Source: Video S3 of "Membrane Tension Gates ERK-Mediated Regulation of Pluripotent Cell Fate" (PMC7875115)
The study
The authors culture mouse embryonic stem cells in a medium that keeps them in the naive pluripotent state (2i+LIF), then move them to N2B27 medium without the inhibitors and LIF so that they begin to leave that state. They ask how cell shape, membrane tension, endocytosis and ERK signalling relate to each other during this step.

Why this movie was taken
It follows living cells transfected with a FRET sensor that reports ERK activity at early endosomes, after the switch to N2B27. It is a confocal time-lapse of a single z-slice, shown as one greyscale panel; the paper does not say whether the grey level is one fluorescence channel or a FRET ratio. The legend gives one frame every 20 min and a start after 6 h in N2B27; the printed clock, apparently hours:minutes, reads 09:00 in the first usable frame and 21:00 in the last. No scale bar is visible.

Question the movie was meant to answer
Does the sensor signal change over time in cells placed in N2B27, where in the cell, and how does this relate to cell shape?

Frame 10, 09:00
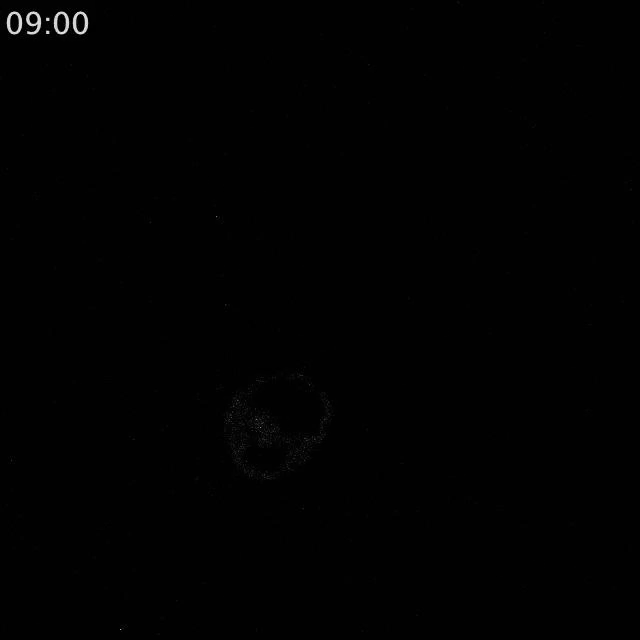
Mouse embryonic stem cells held in 2i+LIF stay naive partly because one inhibitor blocks MEK, the kinase that activates ERK. In N2B27 that block is lifted, so FGF4, which these cells secrete themselves, can drive ERK through FGF receptors and push them out of naive pluripotency. Receptors can keep signalling after endocytosis, from early endosomes, and in other cells high membrane tension opposes the inward bending that endocytosis requires. Naive cells are typically round and later spread, so the experiment asks whether endosomal ERK activity changes as shape does. In sensors of this type, ERK phosphorylates a substrate peptide, and the resulting fold alters FRET.

The weak signal at 09:00 is a decline, not a starting level. From 06:20 to 07:20 this compact, oval cell carries a bright cluster of sensor in a hollow of one large, indented sensor-free area, probably its nucleus. The cluster fades away by 07:40 while the diffuse cytoplasmic signal holds, so falling endosomal ERK activity or release of sensor from membranes fits better than bleaching, though a change of slice could contribute. The cytoplasm then dims too, leaving about a quarter of the 06:20 signal.

At 09:00 the cell is still compact and smooth, without obvious protrusions. Grainy sensor fills the cytoplasm without resolvable endosomes and is slightly stronger between two dark areas. The larger is probably the nucleus; the smaller could be a lobe of it, a second nucleus or a vacuole. Without knowing whether this is a ratio, loss of sensor cannot be separated from loss of activity.

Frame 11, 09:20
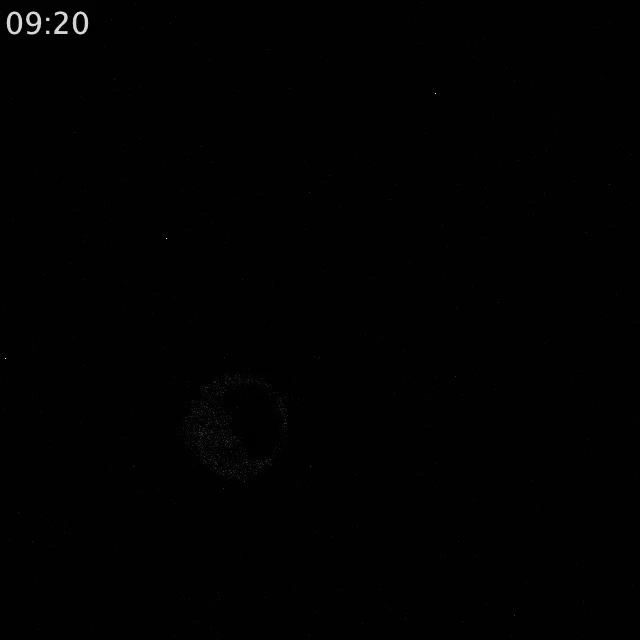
The cell stays rounded and has not begun to spread, but over these 20 minutes it shifts sideways by roughly a third to half its diameter and its interior is rearranged. It extends no clear leading protrusion, so a loosely attached cell rolling or being carried along by neighbours without sensor seems likelier than crawling on a lamellipodium; with no other labelled cell for reference, stage drift could also account for the shift.

One large, off-centre, sensor-free area, probably the nucleus, now presses the cytoplasm into a thin rim on one side and a thick crescent on the other. The smaller dark area is gone, which favours a single cell with a vacuole or nuclear lobe that left the slice as the cell turned, though a second cell is not excluded. The central patch has dispersed too, while the sensor remains weak and diffuse, so there is no sign yet of rising endosomal ERK activity.

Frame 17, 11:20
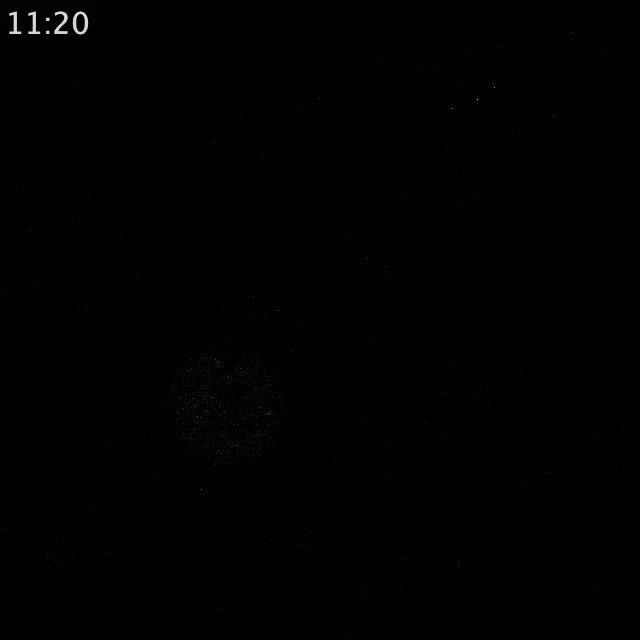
The cell is round and full-sized again at 11:20, but its slice changes strongly on the way. At 09:40 one large sensor-free area fills most of the cell inside a narrow cytoplasmic rim, which fits the single big nucleus of an embryonic stem cell. By 10:20–10:40 the ring has shrunk to about 70% of that width, still around a dark centre, and at 11:00 it is irregular with one pointed extension. Since full width returns by 11:20, the cell probably shifted in height so that the slice cut it nearer one pole; real shrinkage is less likely.

At 11:20 the nuclear area is gone although the cell is as wide as at 09:40. Sensor fills the whole outline as faint mottling with small dark patches, at a little over half the earlier rim's density. The nucleus nearly filled a cell of this width before, so a slice merely passing above or below it should look narrower. Nuclear envelope breakdown as the cell rounds up for mitosis would let cytoplasm fill the centre and dilute it, but no chromosome plate or division is seen, and a slice through a broad, flat base could look the same.

The few brighter grains are near noise level and cannot be called endosomes, so there is no sign of rising endosomal ERK activity.

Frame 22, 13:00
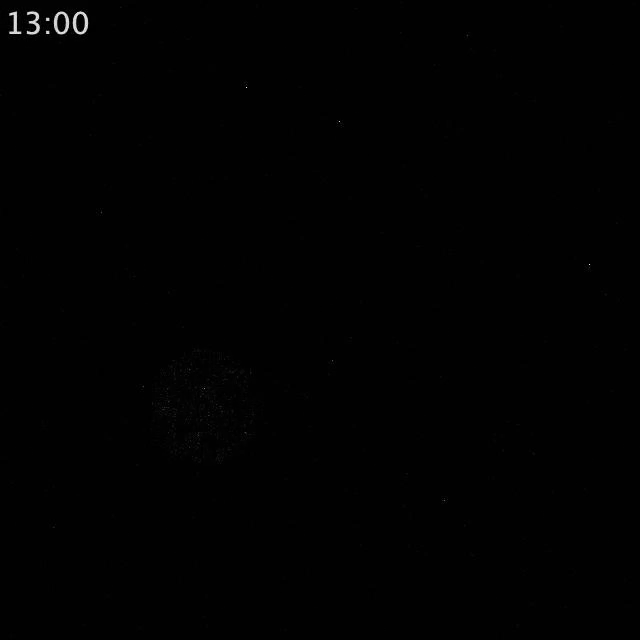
The cell stays in its rounded state for another 100 minutes, with nearly the same width, a smooth outline and no protrusions. Its sensor signal remains faint and diffuse, so neither spreading nor a rise in endosomal ERK activity is detectable. It drifts about a third of its diameter by 12:20, then less, with no sign of directed crawling.

The nuclear area does not reappear as a distinct gap in any frame from 11:40 to 13:00, and the sensor fills the cell evenly from edge to centre. A slice that simply misses a nucleus this large would be expected to be narrower, so mixing of nuclear and cytoplasmic contents in mitosis stays possible. It would be unusually slow, since mitosis in somatic cells takes about 30–60 min (PMC5575289). A delayed mitosis, or a slice through a broad base of the cell, are the readings left open; no chromosome plate decides it.

In population measurements, ERK phosphorylation in these cells jumps when 2i/LIF is removed, falls within 4 h and stays low until a second pulse at 14–18 h (PMC6073214). A quiet sensor at 11–13 h fits that trough. Limited uptake through a tense membrane could add to it, particularly in mitosis, when human cells raise membrane tension and shut down clathrin-mediated endocytosis (PMC3924242), but neither is measured here.

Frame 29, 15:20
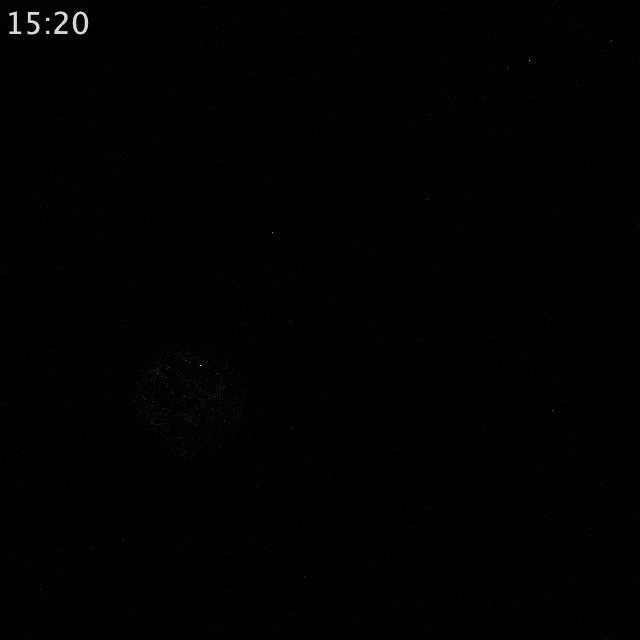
The cell is still in its rounded state after another 140 minutes, and endosomal ERK activity shows no detectable rise. Its width is little changed and it has no lamellipodium; one side looks slightly tapered at 15:20, but a single faint outline is too little to call the start of spreading. It ends only about a seventh of its diameter away, so it may be settled in place, although that says nothing about how firmly it adheres.

The sensor stays diffuse and mottled in every frame, without a lasting nuclear gap; small dark patches differ from frame to frame, so no chromosome plate can be identified. Single bright points change place and also occur outside the cell, so they are detector noise rather than endosomes filling with active ERK.

The filled, round form has now lasted four hours. If it is mitosis, it is strongly delayed; if the slice runs through a broad base, the cell has kept that base almost unchanged. In other work, mouse embryonic stem cells leave the naive state asynchronously, over a day or more, so a cell that has not yet gone through the transition also fits, as would low sensor expression. Single ERK pulses in these cells typically last about 6 min (PMC8918804), so brief activity could fall between frames.

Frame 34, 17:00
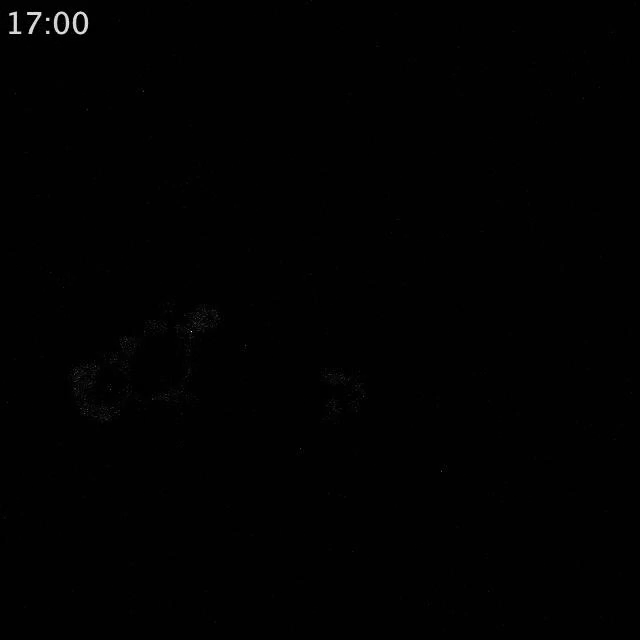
The cell leaves its long-lived rounded state and now changes shape within tens of minutes. It is still round and evenly filled at 15:40 and slightly smaller at 16:00. By 16:20 it is an irregular wedge with two smaller patches trailing off, together almost twice the former diameter and still without a nuclear gap. At 16:40 the cytoplasm is compact again around two sensor-free areas, the first clear ones since 11:00. By 17:00 these lie side by side, one in a thick cytoplasmic ring and a larger one in a thin, broken rim with a lobe beyond it.

Return of sensor-free areas together with sudden remodelling would fit exit from a delayed mitosis, with two nuclei reforming in one cell or two daughters, but no chromosomes, furrow or separation are seen. A shift of slice back to nuclear level, a vacuole or two adhering cells would also fit. Looser cortical support and the start of spreading could drive the shape change, although fragmentation of a dying cell could look similar. A separate patch at 17:00 may be another cell or a fragment entering the slice.

The slice holds about twice the sensor signal at 16:20–16:40 that it held at 16:00, partly through larger area and partly through denser cytoplasm. No endosomes are resolved, so thickness or crowding of sensor could explain it without higher ERK activity.

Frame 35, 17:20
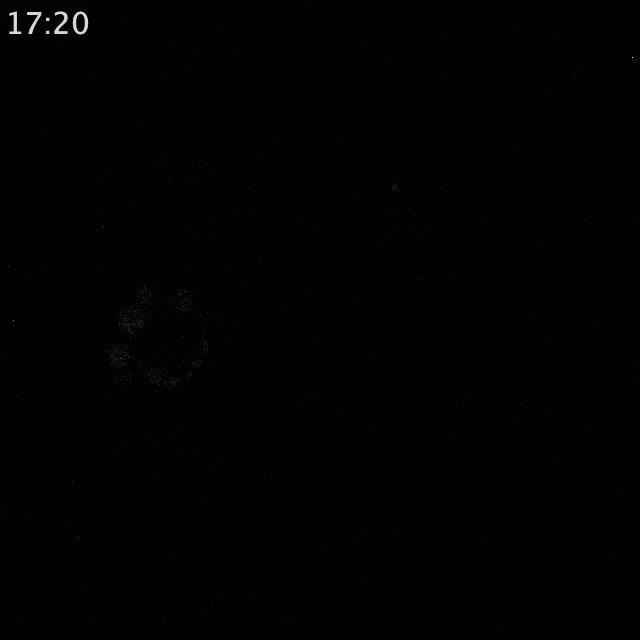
The cell has drawn back into a more compact form within 20 minutes, now with one large sensor-free area, probably the nucleus, inside a thin, broken cytoplasmic rim. Four or five small, rounded lobes stud one side, where at 17:00 there was a second ring. That ring has gone, so the case for two daughter nuclei weakens, although a second cell could have left the slice, as the separate patch may have done.

The lobes look like blebs, which form where plasma membrane detaches from the actin cortex and cytoplasm pushes it outward. In other cells, weaker membrane-cortex attachment both favours blebs and lowers membrane tension, so this could mark a loosening surface. Blebs usually come and go within minutes, too fast to follow here, and a dying cell would bleb too.

The sensor is clearer in the lobes than in the rim, which their greater cytoplasmic thickness could explain. No endosomes are resolved and overall signal has not clearly risen.

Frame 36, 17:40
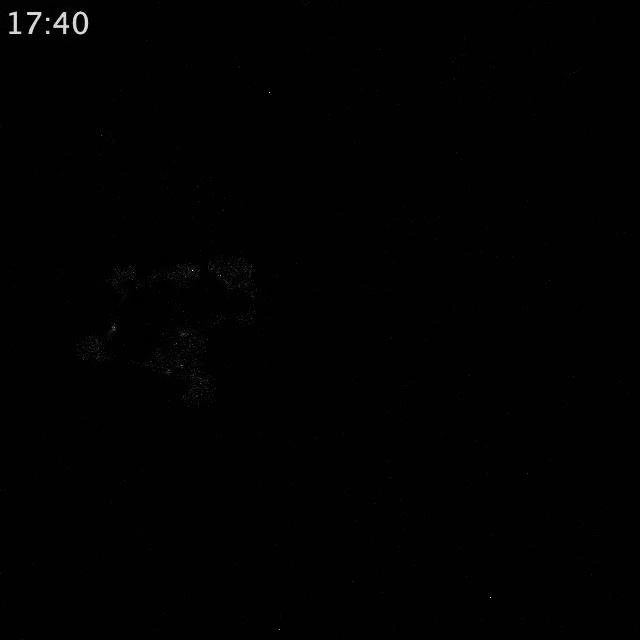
The cell opens out again within 20 minutes, to almost twice its 17:20 width and about one and a half times its height, with sensor-positive lobes at several corners and a tail of cytoplasm on one side. These extensions are broader than the earlier blebs and fit a softened cortex and the start of spreading, but larger blebs or a dying cell breaking up could look similar. Their straight edges are compression, so they cannot be called lamellipodia.

Two sensor-free areas are present again, a large one in the main body and a smaller one beside it, partly enclosed by its own cytoplasm. My weakening of the two-cell case at 17:20 was therefore too strong: a second cell may have re-entered the slice, and would explain much of the enlargement.

The sensor covers more area without becoming clearly brighter. A few grains in the cytoplasm, and one slightly extended spot on the cell's edge, stand out more than before. They could be endosomes carrying active ERK, but must persist to be separated from noise.

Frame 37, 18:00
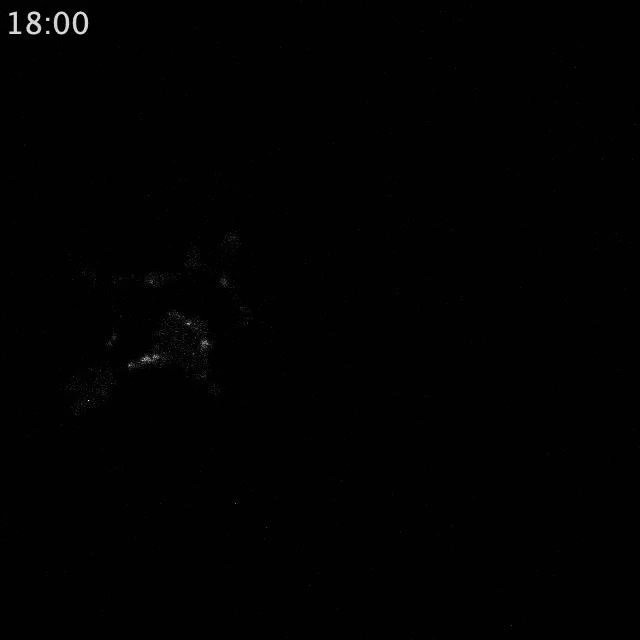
The cell again shows concentrated sensor signal, after more than ten hours without it, and during its remodelling. A bright streak runs along the thin strand of cytoplasm bordering the large sensor-free area, where only faint signal lay at 17:40, and a separate bright spot sits on the far side of the central cytoplasm. Both stand well above the surrounding mottling, so noise or thicker cytoplasm alone explains them poorly. Clustered early endosomes carrying active ERK are a plausible source, but sensor accumulation or folded membrane at a cell-cell contact could look similar. The cell carried a bright cluster beside its nucleus at 06:20–07:20 while compact, so concentrated signal does not in itself require this change of shape. In population measurements, a second pulse of ERK phosphorylation comes 14–18 h after 2i/LIF removal (PMC6073214), which offers a timing explanation independent of shape.

The edge spot seen at 17:40 persists nearly in place but dimmer, which favours a real structure.

The cell also keeps remodelling: one lobe mostly retracts, another patch shifts outward, and the opposite side thins into small islands. Such islands fit slender protrusions crossing the slice, though fragmentation remains possible.

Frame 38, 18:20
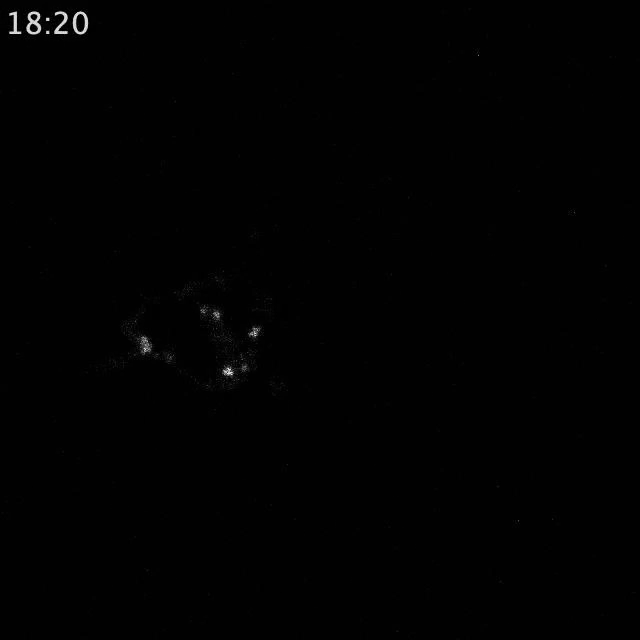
The cell now concentrates its sensor into about six compact bodies, so the punctate signal that appeared at 18:00 has persisted and spread to more sites. They lie in the thin cytoplasm around the large, probably nuclear, sensor-free area and around a smaller one beside it. Sites on several sides make a fold at one cell-cell contact a weaker explanation.

More active ERK on early endosomes would fit, perhaps because a softer surface takes up more receptor. However, the diffuse signal in the central cytoplasm has dimmed, so sensor gathering onto membranes could brighten the spots without higher activity. The larger bodies also look too big for single early endosomes, which are usually below a micrometre; clusters, lysosomes or sensor aggregates are possible, as are dying-cell fragments.

The streak has gone, and 20-minute gaps prevent matching it to particular spots. The broad patch on that side has been replaced by a thin tail as the cell keeps remodelling.

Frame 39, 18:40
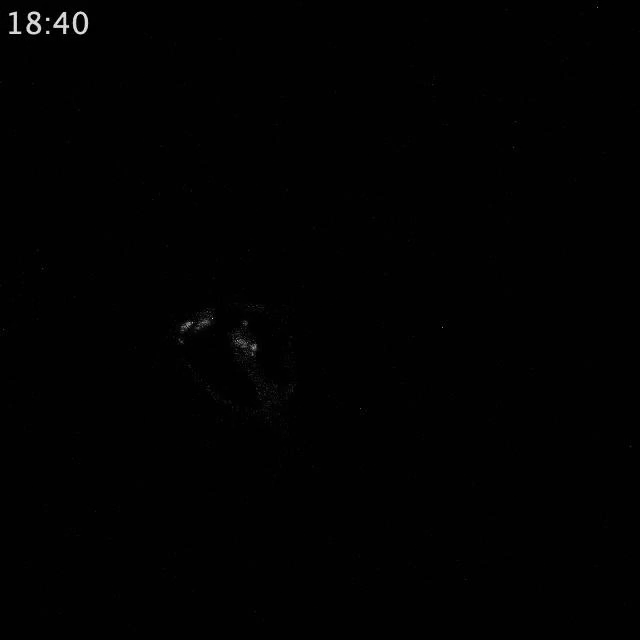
The cell keeps its sensor concentrated for a third consecutive frame, but the compact bodies have regrouped. They now form two looser clusters, one along the rim of the larger sensor-free area and one in the cytoplasm between the two areas, while the bright bodies on the opposite side are gone. In other cells, motors carry early endosomes along microtubules within minutes, so such regrouping is plausible, although turning of the cell or a change of slice could also produce it. The bodies are dimmer and blend into a hazy surround, so endosomal ERK activity cannot be said to have risen further.

The cell has also pulled in its tail and drawn into a wedge with a faint but nearly continuous outline, which makes fragmentation of a dying cell less likely. Both sensor-free areas are now large and elongated, each edged by its own thin rim and separated by a shared cytoplasmic strip. This favours two adhering cells or undivided cytoplasm with two nuclei, but a vacuole beside one nucleus remains possible.

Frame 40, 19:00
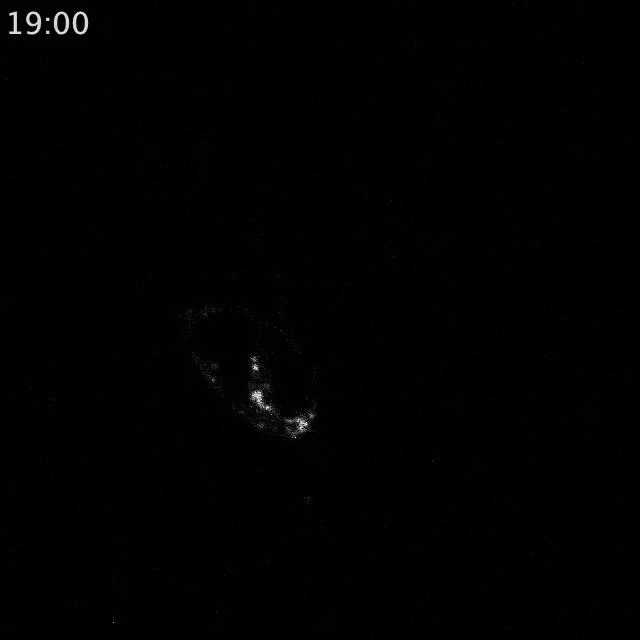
The cell now holds its concentrated sensor mostly toward one end, and these clusters are brighter and sharper than at 18:40, so the punctate state has lasted an hour. One chain runs through the strip between the two sensor-free areas and curves around the base of one, and a new cluster fills the cytoplasm at that end. The cluster on the opposite rim has faded to faint mottling. Endosomes carried along microtubules and gathering beside the nucleus would fit, as would a turn of the cell within the slice. The recovery in brightness is compatible with more endosomal ERK activity, but also with denser packing or better focus.

The cell has smoothed into a long oval without the earlier lobes, which further weakens the dying-cell reading. The bright strip stops partway across, with no visible boundary beyond it, so one deeply indented nucleus becomes possible alongside two nuclei or two cells whose contact is too faint to see.

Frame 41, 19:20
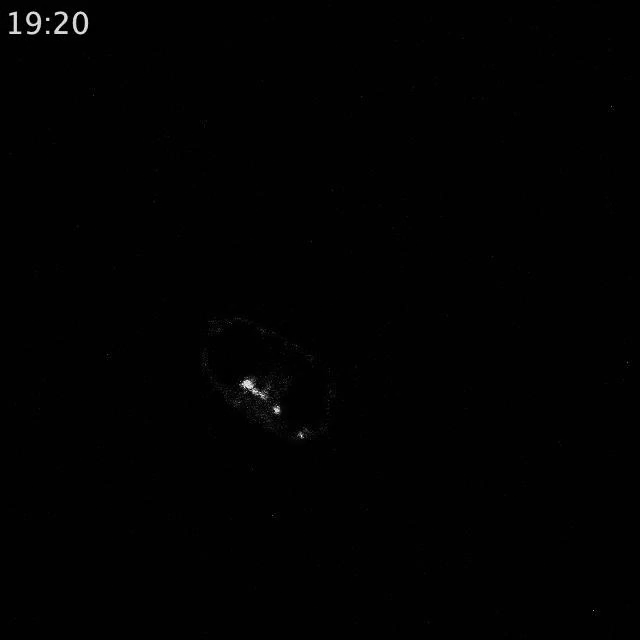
The cell now gathers most of its concentrated sensor near its middle, in the thick cytoplasm between and beside the two sensor-free areas. One large bright body trails a short chain, with a separate compact spot in line with it, while the end cluster of 19:00 has shrunk to a small, weaker spot. Endosomes may have moved inward along microtubules toward the centrosome, but the rows cannot be matched across 20 minutes, and a turn of the cell or change of slice remains possible. A perinuclear position would also suit recycling endosomes, lysosomes or Golgi.

Punctate signal has now lasted 80 minutes, arguing against a brief flash, yet the bright bodies are fewer, so total endosomal ERK activity has not clearly risen.

The cell keeps its smooth oval and size while shifting by about a sixth of its length. No boundary separates the dark areas beyond the cytoplasmic wedge, which modestly favours one indented nucleus, although a faint cell-cell contact could be invisible.

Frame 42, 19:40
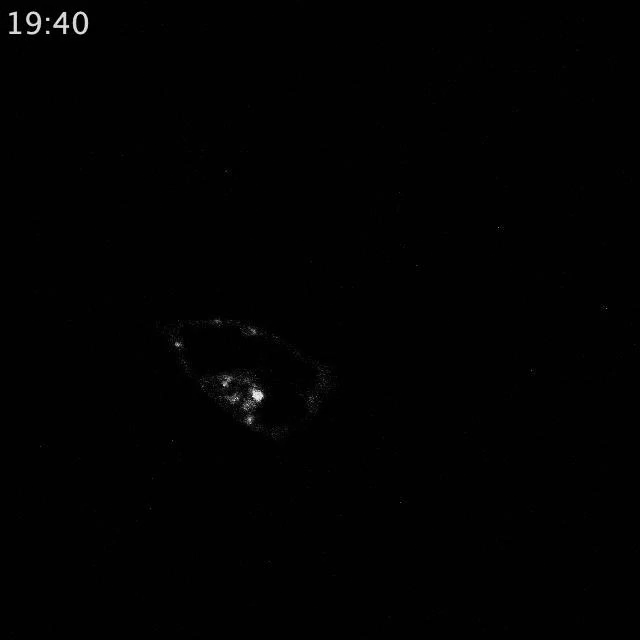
The cell now carries concentrated sensor at more sites than at 19:20, with about five bodies in the thick cytoplasmic wedge and three small spots in the thin rim, where signal had been only faint. The diffuse signal between them is also somewhat stronger, so the new spots are not simply sensor drained from the cytoplasm. More early endosomes with active ERK, some near the surface where uptake begins and others near the nucleus, would fit. A better-placed slice or rising sensor expression would also fit, and the largest body still looks too big for one endosome.

The row of 19:20 has broken up, consistent with endosome traffic or turning of the cell.

The sensor-free areas now form one continuous bent region around the wedge, strengthening the case for a single indented nucleus, whose hollow often houses the centrosome and recycling endosomes. The cell also extends a faint, tapered corner on one side, becoming about a third wider, so it probably continues to spread.

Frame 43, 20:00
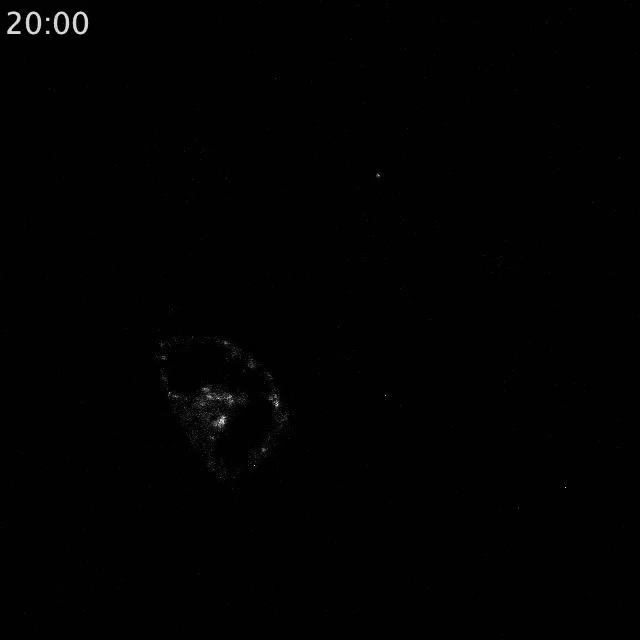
The cell keeps its sensor concentrated for a second hour but spreads it more evenly. The large body in the cytoplasmic wedge is smaller and dimmer, a row of spots now lines the wedge's border with one dark lobe, and several weak spots dot the rim, the clearest on the side that had none at 19:40. Breakup of an endosome cluster with outward transport along microtubules would fit, as would fresh uptake at the surface, but so would a turn of the cell. Since the brightest body faded while weaker sites appeared, total endosomal ERK activity has not clearly risen.

The cell has withdrawn its tapered corner and lengthened in another direction, so my 19:40 reading of continued spreading was premature; reversible remodelling fits better.

The row reaches further between the dark lobes, roughly toward the new rim spot, leaving only a narrow dark bridge. A deeply indented nucleus still fits, but two nuclei or two adhering cells regain some support.

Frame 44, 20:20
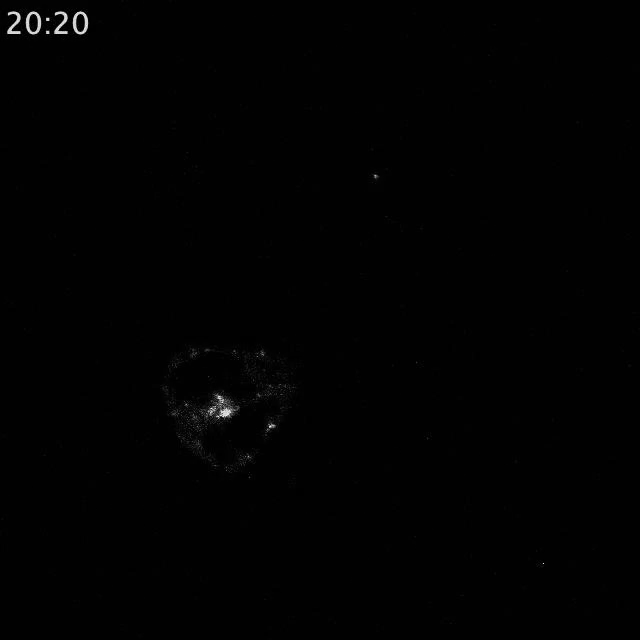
The cell gathers its concentrated sensor back toward its centre. The row and the separate body of 20:00 are replaced by one larger, brighter cluster at the tip of the cytoplasmic wedge, between the dark lobes. Endosomes converging along microtubules toward a centrosome there would fit, and the outward dispersal I suggested at 20:00 has at least not continued. One rim spot beside the lower lobe is also bright, but cannot be matched to an earlier one. The cluster's gain looks larger than the fading along the rim, which is compatible with more endosomal ERK activity, though packing, focus or sensor level could also produce it.

The cell becomes broader and shorter, with a faint patch of cytoplasm filling one upper corner, so reversible remodelling goes on. From that side a faint cytoplasmic band now runs inward toward the cluster, almost completing a partition between the lobes. This favours two nuclei or two adhering cells over one indented nucleus, although a fold deep enough to cross this slice remains possible.

